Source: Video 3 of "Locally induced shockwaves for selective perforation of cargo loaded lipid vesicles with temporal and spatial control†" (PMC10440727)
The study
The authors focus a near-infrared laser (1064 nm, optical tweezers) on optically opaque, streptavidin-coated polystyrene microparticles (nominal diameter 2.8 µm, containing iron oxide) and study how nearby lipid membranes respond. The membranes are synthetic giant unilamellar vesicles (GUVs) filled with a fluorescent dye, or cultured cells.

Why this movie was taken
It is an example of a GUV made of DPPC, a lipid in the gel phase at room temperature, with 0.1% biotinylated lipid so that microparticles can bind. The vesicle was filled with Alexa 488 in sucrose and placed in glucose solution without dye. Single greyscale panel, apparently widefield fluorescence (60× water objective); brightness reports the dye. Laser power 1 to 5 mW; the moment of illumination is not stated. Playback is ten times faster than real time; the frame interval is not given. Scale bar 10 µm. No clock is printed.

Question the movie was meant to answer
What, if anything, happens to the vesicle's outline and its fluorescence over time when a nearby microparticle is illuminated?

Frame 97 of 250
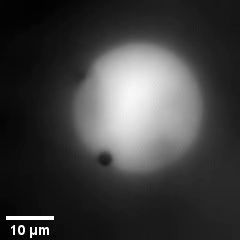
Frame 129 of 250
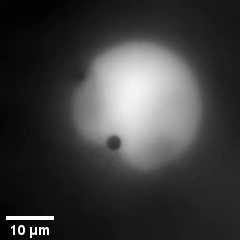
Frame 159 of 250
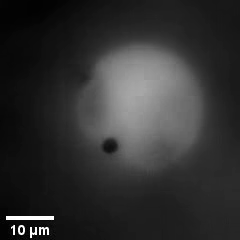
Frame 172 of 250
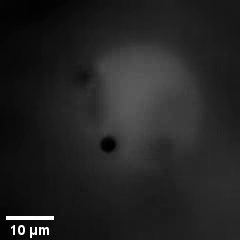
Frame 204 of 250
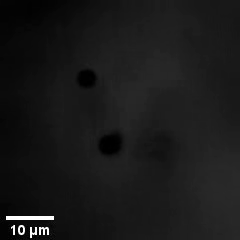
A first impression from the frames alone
Fast dye loss and particle recoil begin together. Seen: between frames 154 and 155 the notes measure a jump in lumen loss from about 0.4-0.7% to 6-7% per frame. Within two frames the particle moves about 1.6 µm outward and the vesicle slides back about half a micrometre. Inference: a stressed gel-phase shell may have torn and released stored elastic strain. Alternatively, the optical force changed and the particle's motion tore the membrane. The coincidence ties mechanical release to permeabilisation, but the order is unresolved.

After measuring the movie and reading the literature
Particle recoil coincides with late fast dye leak
In one stiff lipid vesicle dented by a laser-lit bead, dye first seeped slowly, then about 16 seconds after the illumination marked in the paper the bead moved part-way back and leakage became about ten times faster within two frames, with dye leaving mostly on the bead's side; whether the laser was triggered again is not recorded.

What cannot be tested comes first: this is one event in one vesicle, with no laser log and no membrane label, so a tear and stored strain are inferred, never seen.

A gel-phase (DPPC) vesicle of about 13.4 um radius carries an absorbing bead at its lower-left rim. The bead creeps inward from about frame 96 and between frames 121 and 132 pushes in a deep dent, 3.6 um in all by frame 154. From about frame 128 a slow leak appears and levels off at 0.7 % per frame. At frames 154-156 the loss jumps to 6.5-6.8 % and stays there. In the same frames the bead moves outward by about 1.55 um, 43 % of its inward travel, the dent partly refills, and the vesicle shifts by 0.1-0.5 um depending on the region. The observation is confirmed.

Dye appears outside mainly on the bead's side: about 4 grey levels of excess at its azimuth against about 1 opposite, and the asymmetry survives a control for vesicle shift and dimming. That supports an opening at or near the contact.

Was it the release of a stressed shell? The slow leak after denting and the partial recoil allow it. Two measurements speak against it: leakage did not accelerate over the last 13 frames, and one frame before the jump the bead jogged inward, a step larger than any of 119 comparison steps. The jog resembles, more weakly, the step at frame 122, near the marked illumination. It is small and less clear in the coarser tracker. I therefore favour renewed illumination or another laser change (60 %) over spontaneous failure (35 %), but cannot tell them apart.

The source shows this vesicle in Fig. 3b at 0.0, 0.5 and 25.4 s. Matching by eye gives about 0.5 s per frame and illumination at frames 121-122. The jump is about 16 s later, between panels, and is not described; DPPC release is called uneventful. Fig. 1e has a DPPC point near 13.6 um and 63 nm; the fast phase here gives 62-69 nm by the paper's equation, depending on assumed membrane thickness. The authors may thus have fitted the fast part, perhaps from a trigger there. Fig. 1c shows that they re-illuminate.

Of the two other vesicle movies, neither shows a slow prelude or delay; one shows a jolt at leak onset. Joint motion and leakage is the paper's own result. New are the delay, slow prelude and partial recoil, seen once. The nearest other papers opened report cracks in gel vesicles and lasting nanopores, without recoil.

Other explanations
(A) Spontaneous failure of a shell held indented, releasing elastic strain (the first reader's reading), about 35 %. For: the slow leak starts only after the dent forms, and its rate rises over frames 128-153 (slope 0.018 +- 0.003 %/frame per frame); recoil is partial and the dent relaxes. Against: no acceleration just before failure (slope 140-153 0.007 +- 0.006, p = 0.29; 146-153 0.001 +- 0.014); particle static; the pre-event jog is inward, as if pushed.

(C) Laser switched off so the particle recoils and unplugs or tears the membrane, about 10 % (included in the 60 % above). For: recoil is towards the start, and the paper mentions pores obstructed by the particle. Against: the inward jog.

(D) Local heating of DPPC towards melting might explain the slow leak; untested, and alone does not explain the jump.

(E) Stage step, focus change, splice or codec artefact, under 3 %: different directions of motion, no duplicates, and the new loss rate persists for more than 40 frames.

(F) Bleaching or lamp change: excluded, as the far field brightens (34.3 to 36.9) while the lumen falls.

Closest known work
Nearest: PMC10440727 (opened; the source). Same: displacement with leakage, and two-step leakage on re-illumination (Fig. 1c). Left as new: only the slow leak in a dented state, the roughly 16 s delay and the partial recoil, in one vesicle.
PMC5859178 (opened, passages): folds and cracks in gel-phase DPPC GUVs after electric pulses, slow relaxation; cites Knorr et al. (not opened) for irreversible cracks. Different: no indenting particle, no recoil.
PMC8188222 (opened, passages): long-lived submicroscopic pores in charged fluid GUVs. Different: fluid membrane, no second jump.
PMC9813155 (opened, but my search words returned no passage; abstract only): trapped particles indent GUVs until uptake.
PMC9101053 (abstract only): forced engulfment of particles.
Searches covered titles and abstracts only.

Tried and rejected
Stage step (directions differ); duplicates (none); bleaching (about 0.04 %/frame). A Laplacian tracker alone was confounded by the lumen edge, so a radial-gradient tracker was added; the 154 jog is from the Laplacian tracker and only 0.5 px in the coarser radial one. Single-ray rim fits were noisy, so registration and a circle fit were used. Plume as a mere effect of vesicle shift and dimming: rejected by the shift control, although that control leaves a smaller excess of up to 2.2 grey levels opposite the particle for the largest shift. A plume during the slow phase was looked for and not seen; at a tenth of the rate it would lie near the noise. Acceleration of leakage towards failure was tested and not found in the last 13 frames.

